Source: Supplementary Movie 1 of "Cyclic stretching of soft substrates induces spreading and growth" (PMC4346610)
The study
The authors plate primary mouse embryonic fibroblasts (PMEFs) on fibronectin-coated silicone rubber (PDMS), either flat (rigid, Young's modulus about 2 MPa) or moulded into arrays of soft submicron pillars, with or without stretching of the substrate, and examine cell shape, actin stress fibres, forces and proliferation.

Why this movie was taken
It is part of the basic comparison of the two substrates. One field of live, unlabelled cells is shown in transmitted light (it looks like phase contrast; the paper does not say). Green labels in the frames mark flat PDMS on the left and nanopillars on the right. Pillars are 2 µm high, 500 nm in diameter, 1 µm centre to centre, with bending stiffness 2.3 nN/µm. The caption mentions no stretching, so the substrate is probably unstretched, but this is not stated outright. The outlined bars and characters in the field are not explained in the paper. 235 frames; frame interval, total duration and scale are not given, and there is no printed clock or scale bar.

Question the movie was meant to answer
How do the shape and spreading of the fibroblasts over time compare between flat PDMS and soft pillars?

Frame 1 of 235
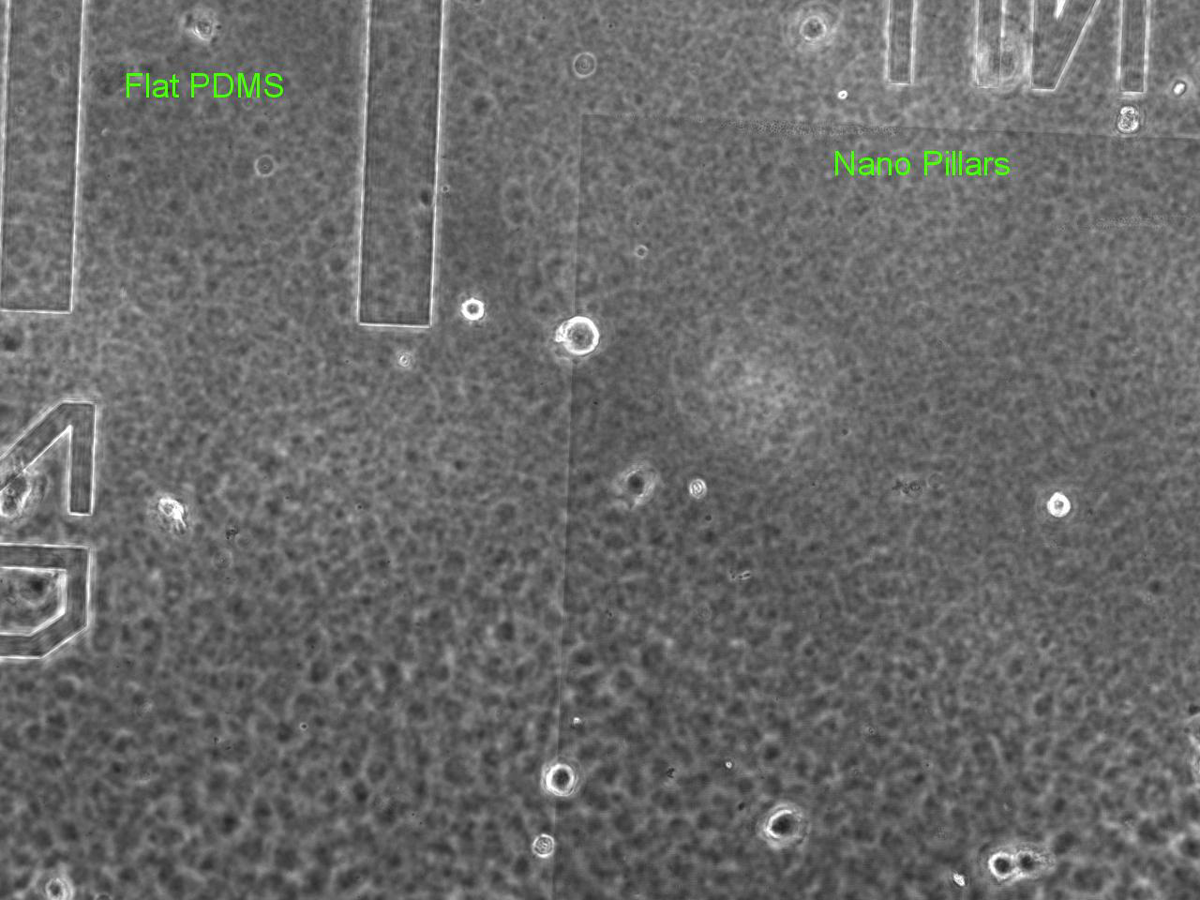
These are primary mouse embryonic fibroblasts, connective-tissue cells that need anchorage to spread and proliferate. Their integrins bind the fibronectin coating and cluster into adhesions linked to actin. Actin polymerisation then pushes the cell margin outward, while myosin II pulls on the adhesions and tests how firmly the substrate resists. On rigid surfaces, fibroblasts are known to reinforce adhesions, build stress fibres and flatten; where resistance is low, adhesions often mature poorly and spreading is limited. Here both surfaces carry the same ligand, but a pillar tip yields about 1 µm for every 2.3 nN, and the pillars also break the adhesive area into 500 nm islands, so compliance and topography change together.

The cells are at an early stage of attachment, probably soon after plating. Most are compact and round on both sides of the boundary, their thickness giving bright, haloed edges. A few have begun to spread: one on flat PDMS extends short processes, and some on the pillars show a faint, thin skirt around a thick centre, probably early lamella. The smallest round bodies may be debris or dead cells. The mottled background is not a cell layer, so the cells are sparse and largely without neighbours. No clear difference between the substrates is visible yet.

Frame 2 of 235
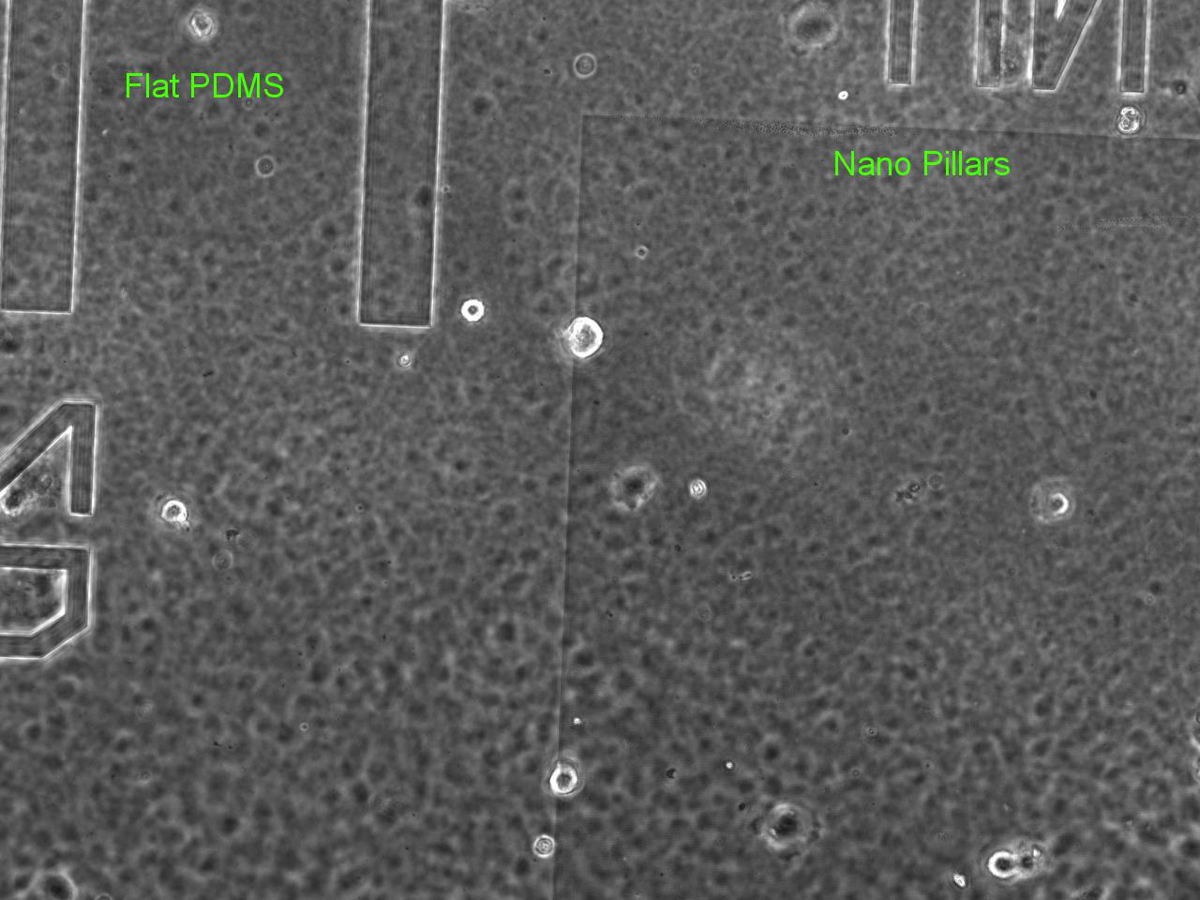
The fibroblasts are moving from attachment into early, mostly isotropic spreading, and they do so on both substrates. On the pillars, the compact cell on the far right now has a thin skirt around its thick centre, and two others have lost much of their bright rim, one with a ragged margin, as cells do when they flatten. On flat PDMS, the cells within the outlined characters also flatten and lose their haloes. Actin polymerisation probably drives the margin outward as integrins engage fibronectin, a step that in other fibroblasts needs little sustained substrate resistance, which may explain why the pillars do not yet hold cells back.

Spreading is not synchronous: the cells at the boundary stay round. The flat-PDMS cell I described as extending processes has largely withdrawn them and rounded up, so those were probably transient protrusions or blebs rather than established spreading. A small focus shift could exaggerate some contrast changes, but not the new skirt.

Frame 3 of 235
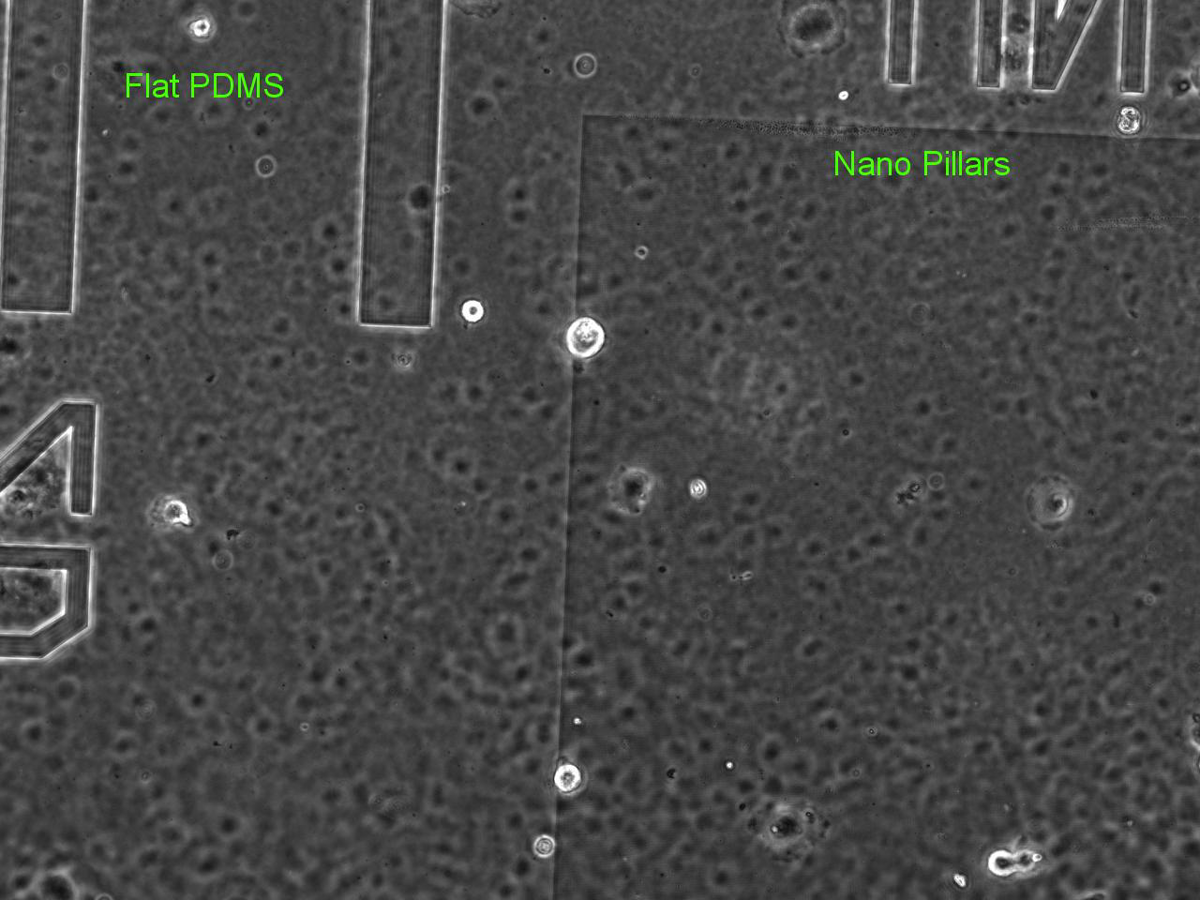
The fibroblasts on the pillars keep spreading outward on all sides, so pillar compliance still does not block this early phase. The far-right cell widens its thin skirt into a more even ring, while the bright crescent over its thick centre shrinks to about half its former area without vanishing, as expected if cell volume is being redistributed into a flattening lamella. The lower pillar cell has widened, with a thin, ragged margin around its body. Local bursts of actin assembly and uneven adhesion to the pillar tops could both produce that raggedness.

On flat PDMS, the cell beside the outlined characters, nearly round before, now has a faint skirt on one side and a short, bright process on the other. That is probably an early, uneven attempt at spreading, not yet stable polarity. The boundary cells stay round. Cell-to-cell differences in attachment timing therefore still outweigh any visible substrate effect. The background contrast also shifted, but that cannot account for the wider margins.

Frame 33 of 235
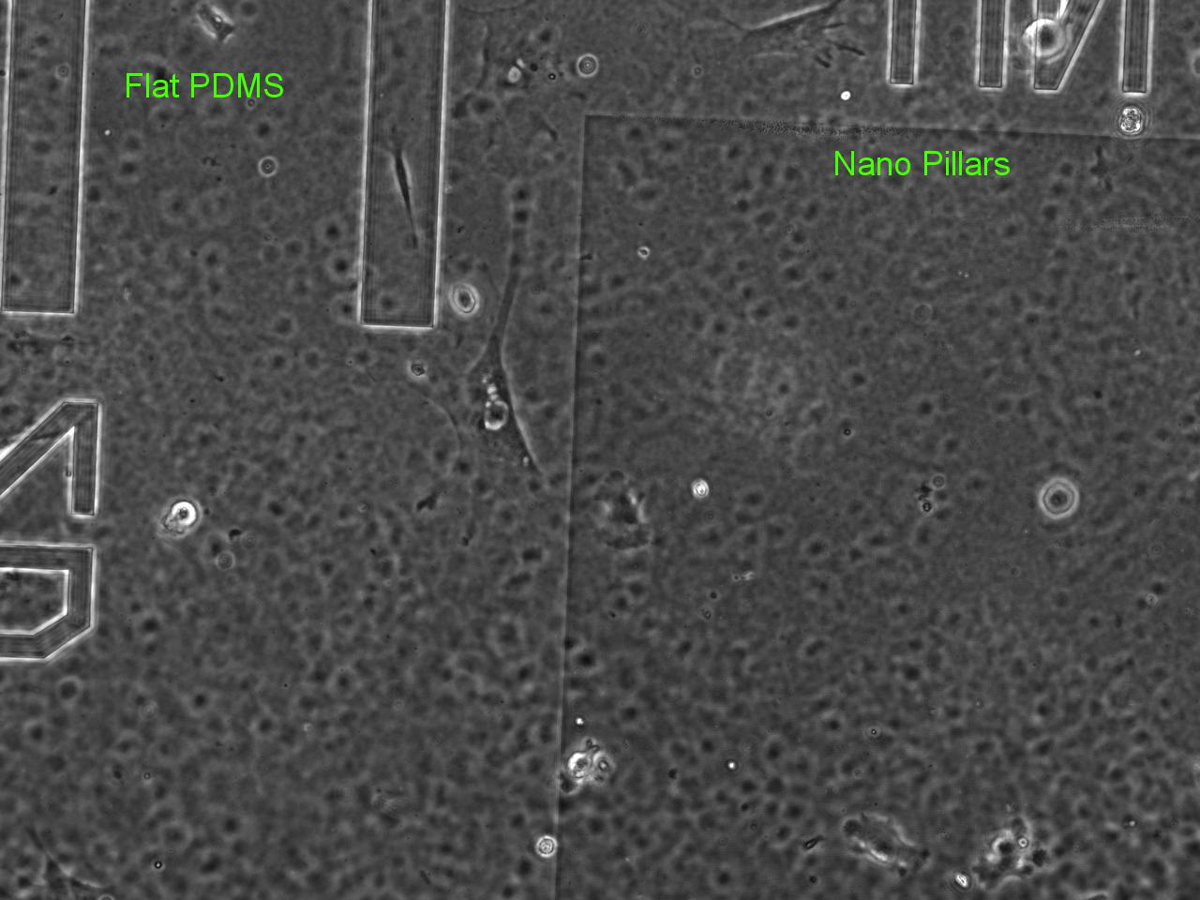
The fibroblasts polarise on both substrates, but only those on flat PDMS keep what they build. The clearest flat-side case is the upper boundary cell. It first flattened into a broad disc across both surfaces, then drew off the pillars and settled on flat PDMS with a smooth, taut edge facing the boundary, and finally stretched into a spindle with a long process. Probably its adhesions matured better on the rigid side, so myosin tension could pull the pillar-side margin in; guidance by the boundary itself is an alternative. A spindle cell inside the nearby bar also lengthened.

On the pillars, the two lower cells became elongated within the first few frames of this interval, as early as any flat cell. Both then rounded abruptly, one by frame 10 and the other by frame 22, and at least one has since re-elongated. Protrusion and polarity therefore work on pillars, and holding on is probably what fails. The lower boundary cell flattens into a ragged, lobed patch, the left pillar cell stays small and ragged, and the far-right cell stays round with its halo regained.

Flatness alone does not guarantee spreading: the cell beside the characters remains rounded, and the one by the bar flattened, then rounded up again.

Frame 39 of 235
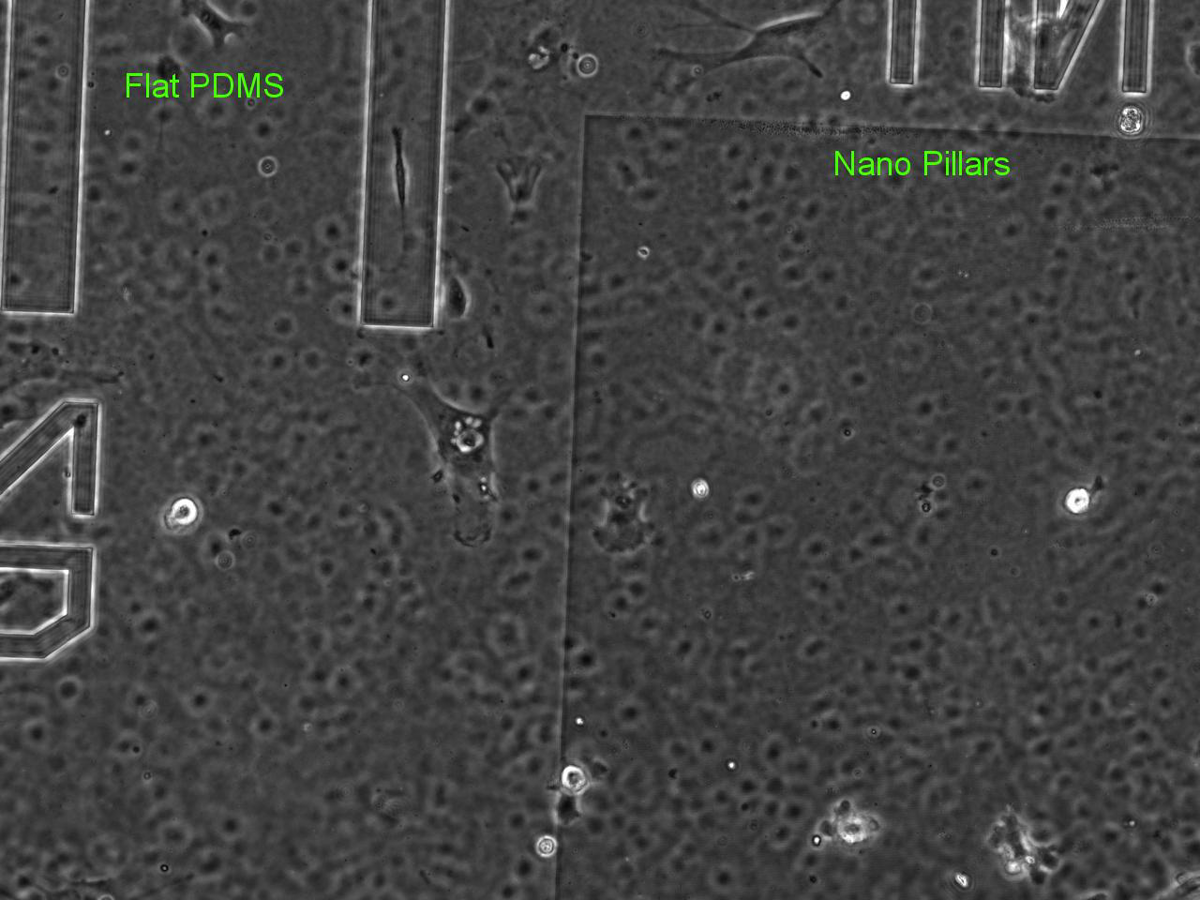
The fibroblasts on flat PDMS now turn protrusion into shape change and movement, while those on the pillars keep protruding without holding what they gain. The upper boundary cell gives up its long rear process and sends a fan of lamella toward the boundary. It then withdraws this fan short of the pillars and ends up polygonal, farther onto flat PDMS, fitting adhesions that support traction and switching of the leading edge. A small forked body now lies where the long process ended: either a neighbouring cell or a fragment left by retraction. The cell by the bar, which had rounded up, flattens again along the bar's edge, so its rounding was reversible.

On the pillars, the far-right cell puts out a ragged skirt, then contracts into a compact, bright body. One lower cell likewise shortens abruptly and rounds up, while the left cell reshapes its scalloped margin without growing. Probably myosin pulls in margins that weak adhesions cannot anchor. The round cell beside the characters still shows that flatness alone is not enough.

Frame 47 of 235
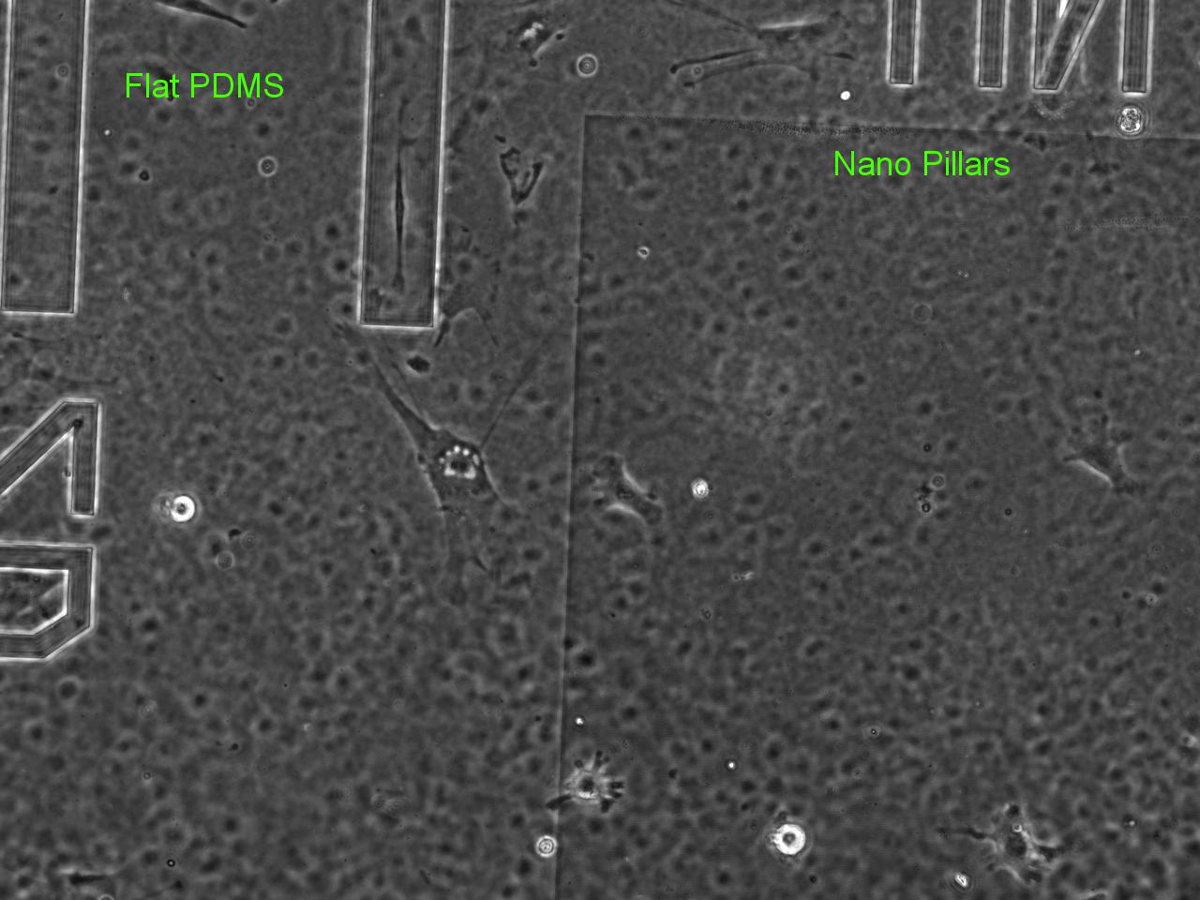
The fibroblasts on the pillars are cycling between spreading and collapse, and two now polarise while staying small. The far-right cell, just compacted, pushes out on one side, flattens within a few frames and holds a fan with a ragged front and a smooth, concave rear. The left cell changes from a scalloped patch to an angular body with concave edges between its corners. Such edges suggest actomyosin tension held at adhesions, so my idea that pillar adhesions cannot anchor margins was too strong: they can, at least for a while. The lower cell shows the limit: it stretches out, then abruptly rounds up, probably because adhesions fail under contraction. Mitotic rounding is possible, but its earlier rounding makes this less likely.

The lower boundary cell, ragged and spread before it rounded near frame 37, spreads again with short spikes, so it too is cycling and is not merely a late starter. On flat PDMS, the polygonal cell extends longer processes and the spindle in the bar lengthens, reaching farther than pillar cells. The cell beside the characters remains round.

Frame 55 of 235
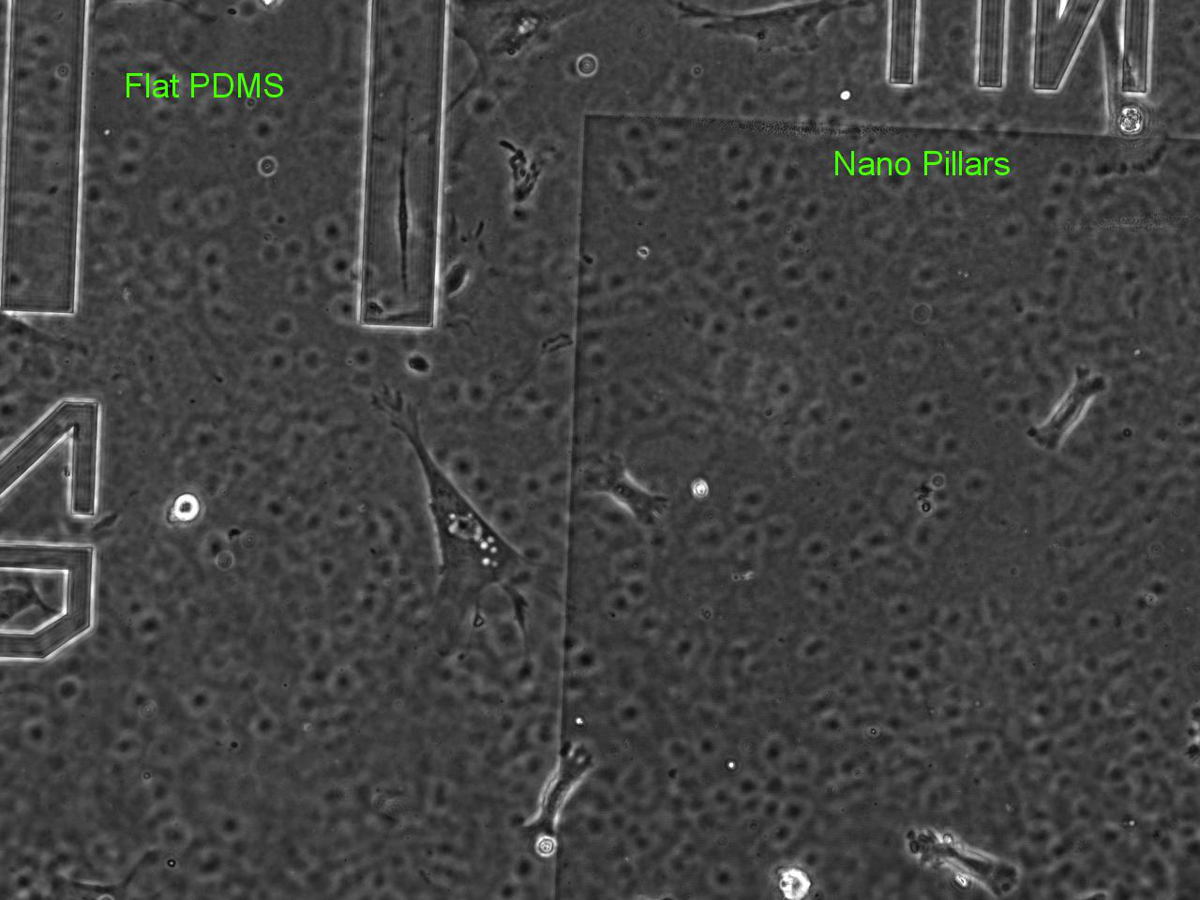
The fibroblasts on the pillars can rebuild polarity quickly but rarely keep it. The far-right cell turns its fan into a short two-ended shape, rounds up, respreads with a ragged margin and becomes bipolar again along a different axis, all within a few frames. It re-forms as one cell, with no daughters visible, so contraction with loss of adhesion explains the rounding better than mitosis. The two lower cells also cycle: one spreads, elongates and rounds up again, while the other goes from spiky to compact to elongated. The concave sides between ragged ends suggest that myosin tension is held at a few end adhesions, so losing one could collapse the cell. The left cell keeps its small, concave-edged form, so collapse is not inevitable. The lower boundary cell swaps its spikes for a similar bipolar shape.

On flat PDMS, the polygonal cell drops its boundary-facing process and narrows, then widens into a triangle without rounding. Its remaining long process ends in a splayed tip, probably because distributed adhesions hold during remodelling. The cell beside the characters remains round.

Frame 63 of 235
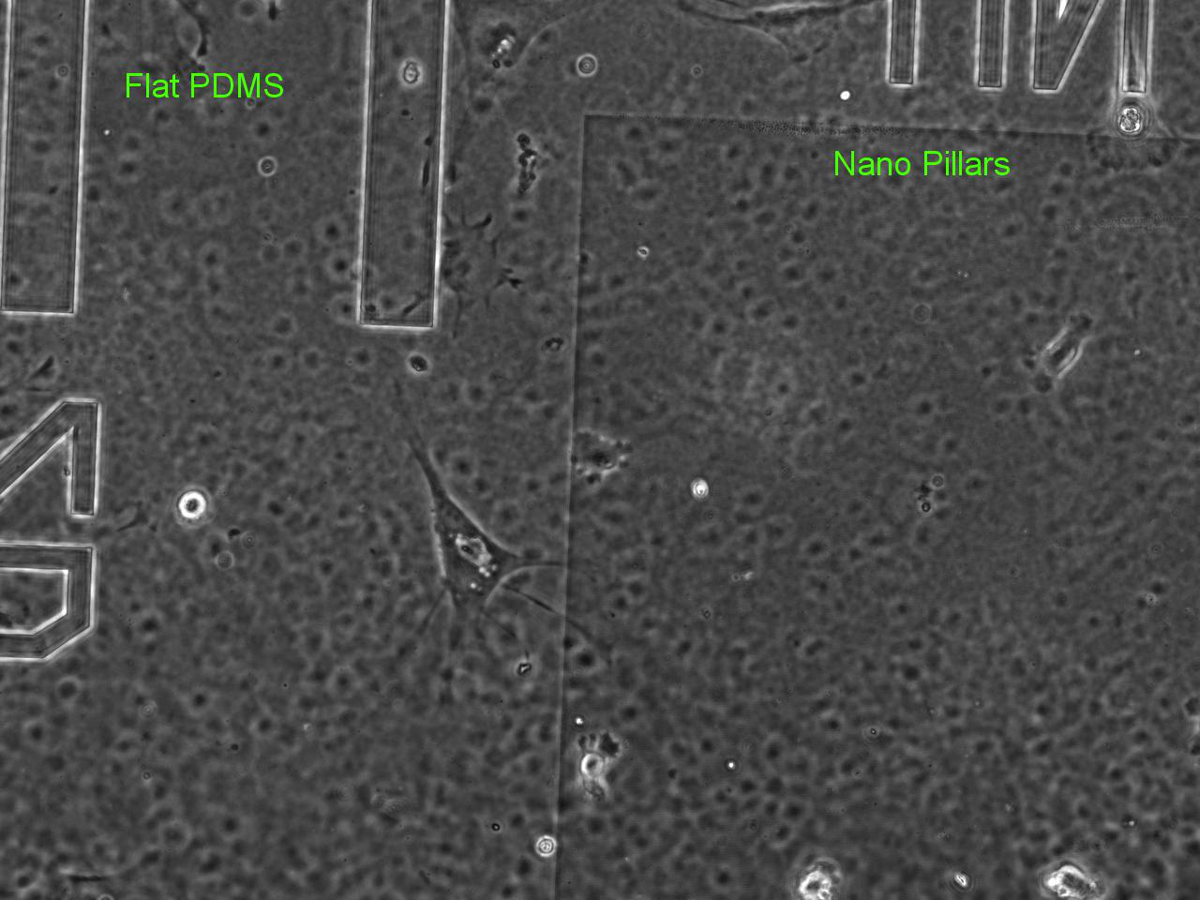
The fibroblasts on the pillars still polarise and collapse repeatedly, so their limit is holding a shape, not forming one. The far-right cell rounds completely, respreads with a ragged skirt and is bipolar again within a few frames, still as one cell. The lower boundary cell shortens, elongates, then contracts again, now on the pillar side. Both lower pillar cells end compact. The left cell, which I used as the exception, also loses its concave-edged form and becomes a ragged patch. Such abrupt losses fit myosin tension detaching a few end adhesions.

On flat PDMS, the triangular cell stays spread while exchanging processes: its splayed tip fades, and thin extensions reach toward the boundary, one crossing onto the pillars. An older process thins and leaves a small body at its tip, probably a fragment still stuck to the rigid surface. Flatness is not fully protective, however: the spindle in the bar apparently contracts into a small oval body farther along it.

